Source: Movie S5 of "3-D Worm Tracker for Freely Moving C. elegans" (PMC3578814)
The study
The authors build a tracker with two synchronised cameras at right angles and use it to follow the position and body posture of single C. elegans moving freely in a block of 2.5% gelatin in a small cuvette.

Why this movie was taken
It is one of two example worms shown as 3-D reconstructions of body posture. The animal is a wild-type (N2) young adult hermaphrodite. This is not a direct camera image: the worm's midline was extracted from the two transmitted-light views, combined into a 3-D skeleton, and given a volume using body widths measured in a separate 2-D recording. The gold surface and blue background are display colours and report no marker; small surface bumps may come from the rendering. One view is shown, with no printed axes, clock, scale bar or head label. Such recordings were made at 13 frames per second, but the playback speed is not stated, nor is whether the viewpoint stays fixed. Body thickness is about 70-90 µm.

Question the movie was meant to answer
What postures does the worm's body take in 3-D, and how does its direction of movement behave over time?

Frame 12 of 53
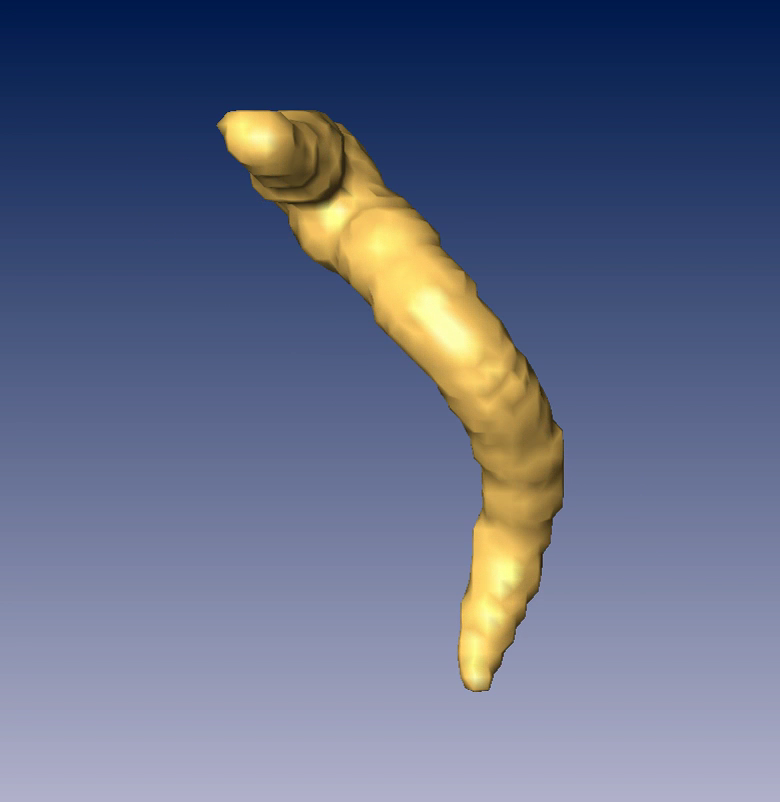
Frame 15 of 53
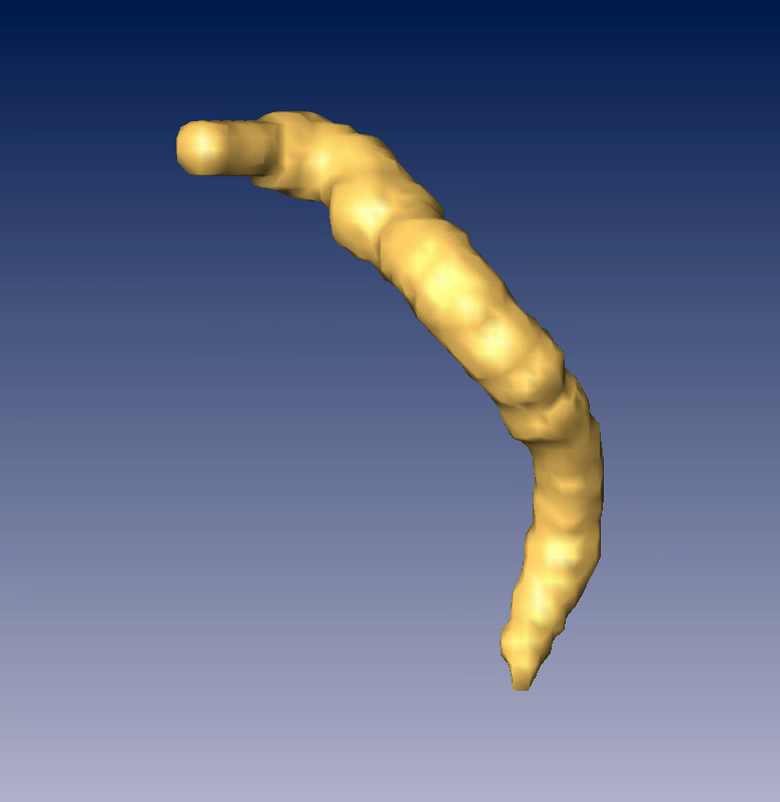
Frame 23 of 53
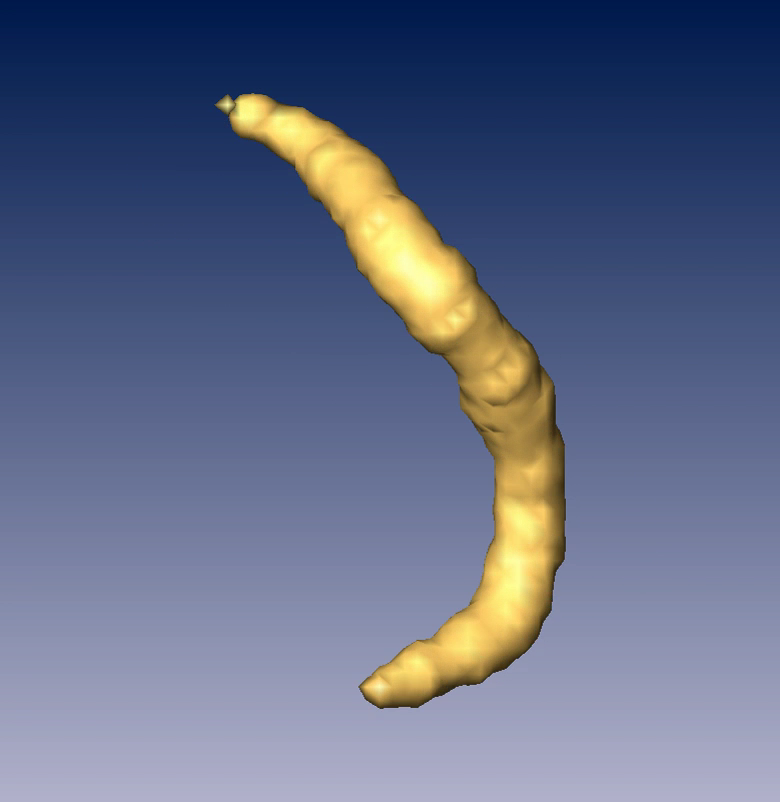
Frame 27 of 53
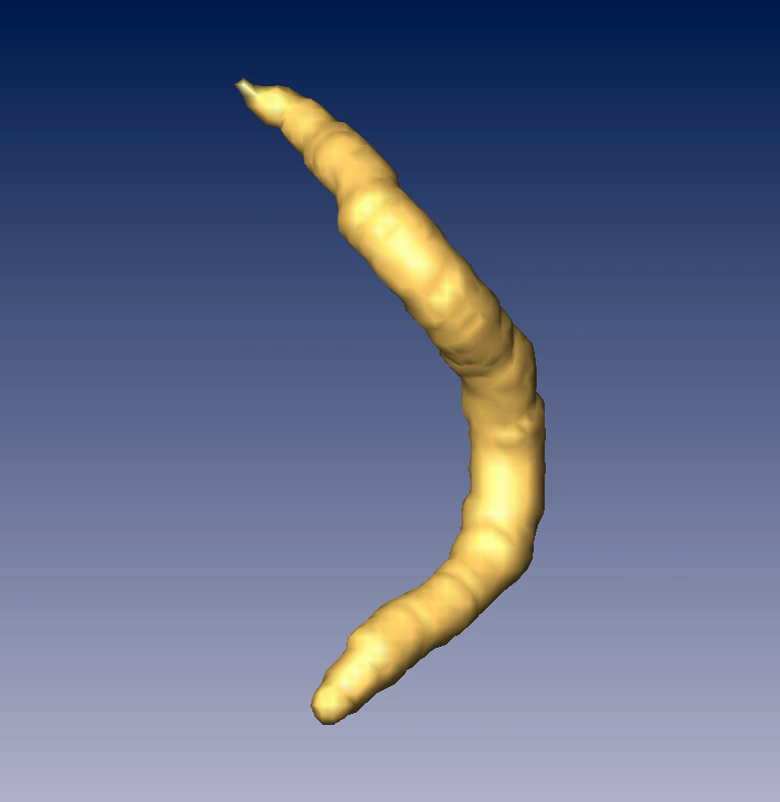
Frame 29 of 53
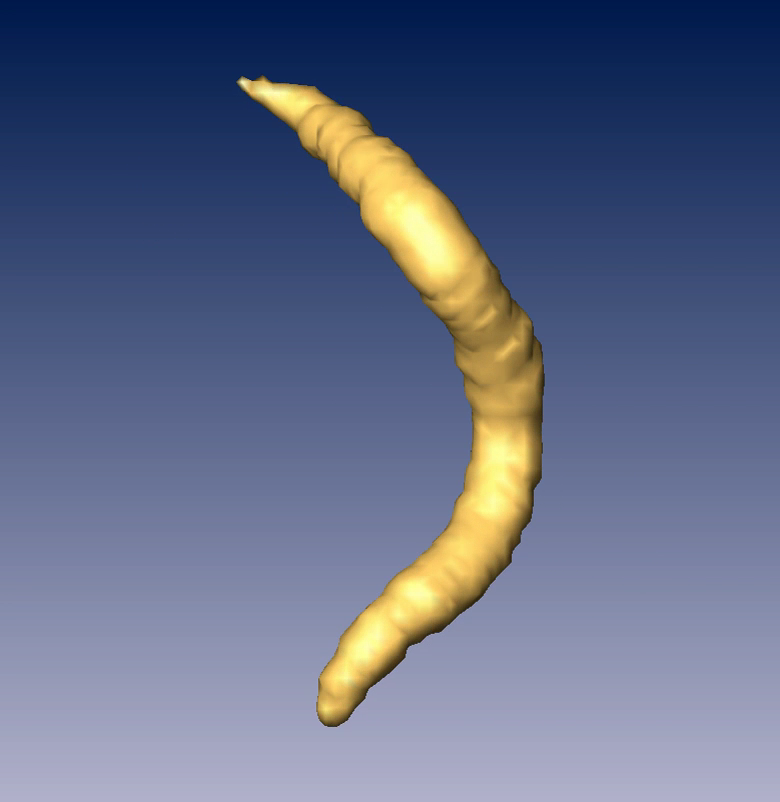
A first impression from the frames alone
The depth slope travels with the in-plane bend and stays ahead of it, as in a travelling 3-D twist. Seen: a shaded stretch moves from near the rounded end toward the last fifth of the body. In frames 23, 41 and 53 it lies just on the fine-tip side of the main in-plane bend, with a similar though perhaps shrinking offset. Inference: if shading reports slope in depth, bending in depth and bending across the view are propagating as one coupled pattern. A lasting offset between them would give the posture a handedness, like part of a helix. A flat wave tilted to the view could also carry a sloping stretch, so the offset and torsion must be measured.

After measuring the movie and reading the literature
Dark band is one slope of worm's wave
In one short recording of one worm, a dark stretch moving toward the tail is a part of the body wave that slopes in depth, and sideways bends travel with it, but it keeps no fixed lead over them, and whether the body twists like a helix was not measured.

What could not be tested comes first. Torsion, which would decide whether this worm forms part of a helix, was not measured: only one rendered view is available, bright slopes are ambiguous in sign, and perspective is strong. Everything below concerns one worm, 41 unique postures, with a cut between frames 11 and 12.

The worm crawls through gelatin with its round end, the head, leading. In this view its main wave bends mostly toward and away from us. The dark stretch is one slope of that wave. It moves from 93% to 14% of projected length. A lit-tube model makes it slope away from the viewer toward the head (error 14.4, against 20.9 for the reverse), and the figure's second view agrees in 3 of 3 time points, by eye.

In-plane bends travel at nearly the same rate (2.3 against 2.0% per frame), so the reader's coupled propagation is seen. The lasting lead is not. The nearest bend is level with the dark centre (+0.7 +/- 2.3%, n=32). Against the strongest bend, the dark stretch sits 20-33% tailward in 18 of 32 frames, which is what the reader saw, but is level in 7, about 60% tailward in 4 and headward in 3. The strongest bend simply changes.

The posture is non-planar at 2 of 3 figure times: S-shaped in one view, C-shaped in the other. After the cut, only 2.5% of points bend the other way, with about 99 degrees of turning. One-sided turning plus an alternating wave would make torsion alternate; a simulated helix would instead reverse its in-plane bend. That is inference. Speaking against it, a looser count finds inflections in 44% of all postures, and S4 does alternate in phase with slope, as the simulated helix does.

The simplest account is an ordinary wave plus one-sided steering. The paper already reports nearly parallel bends during an 80-degree change of direction and, in other recordings, bending direction propagating along the body. Only the level alignment of slope and nearest bend is added here, and it lacks repetition: S4 and S6 show co-travel (2 of 2) but not this one-sided arrangement (0 of 2).

Two same-sided bends per wave might mean pulsed steering. One trough exceeds the projection model, the other does not, and time-shifted controls nearly match the real correlation. Original two-camera midlines would decide it.

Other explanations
1) Lasting helical twist (the reader's). For: co-travel; local torsion should have one sign over the dark stretch; and S4, with its bend in phase with slope and alternating in sign, resembles the simulated helix, so helix-like stretches in other worms are not excluded. Against in S5: a circular helix gave 3 reversals of in-plane bending; S5 shows 2.5% reversed points. About 8%.
2) Flat wave tilted to view. For: the paper calls the 0 s posture planar; S6's sign-switching offsets suit changing tilt. Against after the cut: outlines disagree in inflections at 2 of 3 figure times. About 5%.
3) Projection or rendering effects making the two-bends-per-wave pattern. For: turning evenly per body length gives apparent peaks with 1.5-fold contrast; the head-side trough is 1.55-fold (1.32 against 2.05 deg per %). Against: the tail-side trough is 6.8-fold (0.30 against 2.05). About 60% as a contributor, compatible with the main explanation.
4) Shading from heading alone, not slope. Against: the depth sign agrees with the second view in 3 of 3 figure times. Under 5%.

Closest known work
PMC3578814 (source, opened) is nearest: same worm, non-planar posture while turning, and bending direction propagating along the body. Left as new: only the measurement that the depth slope and nearest in-plane bend are level, in one worm. 
PMC6040744 (opened, keyword passages): 3-D C. elegans by light field; measures non-planar deviation and the rate at which the bending plane turns in swimming. Differs: no slope-to-bend offset in the passages read. 
PMC5030097 (opened, keyword passages): turns on agar are the body wave plus a curvature pulse. Same superposition logic; differs: one plane, deep turns. 
PMC8439010 (opened by keyword): the terms searched gave nothing relevant. Seven searches found nothing closer, within open papers' titles and abstracts only.

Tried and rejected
Free reflectance fit gave a depth sign that contradicts the upper-left light and the self-overlap; replaced by constrained lighting. Integrating shading into depth: rejected, bright slopes ambiguous and length unstable. Digitising panels for a plane fit: rejected, X-Z and Y-Z heights disagree strongly, probably perspective. Pooled S6 lag was near zero (max 0.07), while short windows reached 0.84, so the measure can find coupling but the sign is not fixed. Mean lag correlation in S5 is weak evidence, because time-rolled controls nearly match it. Pre-cut frames were excluded from offset statistics. Not run: torsion sign, and the 44% inflection count split at the cut.

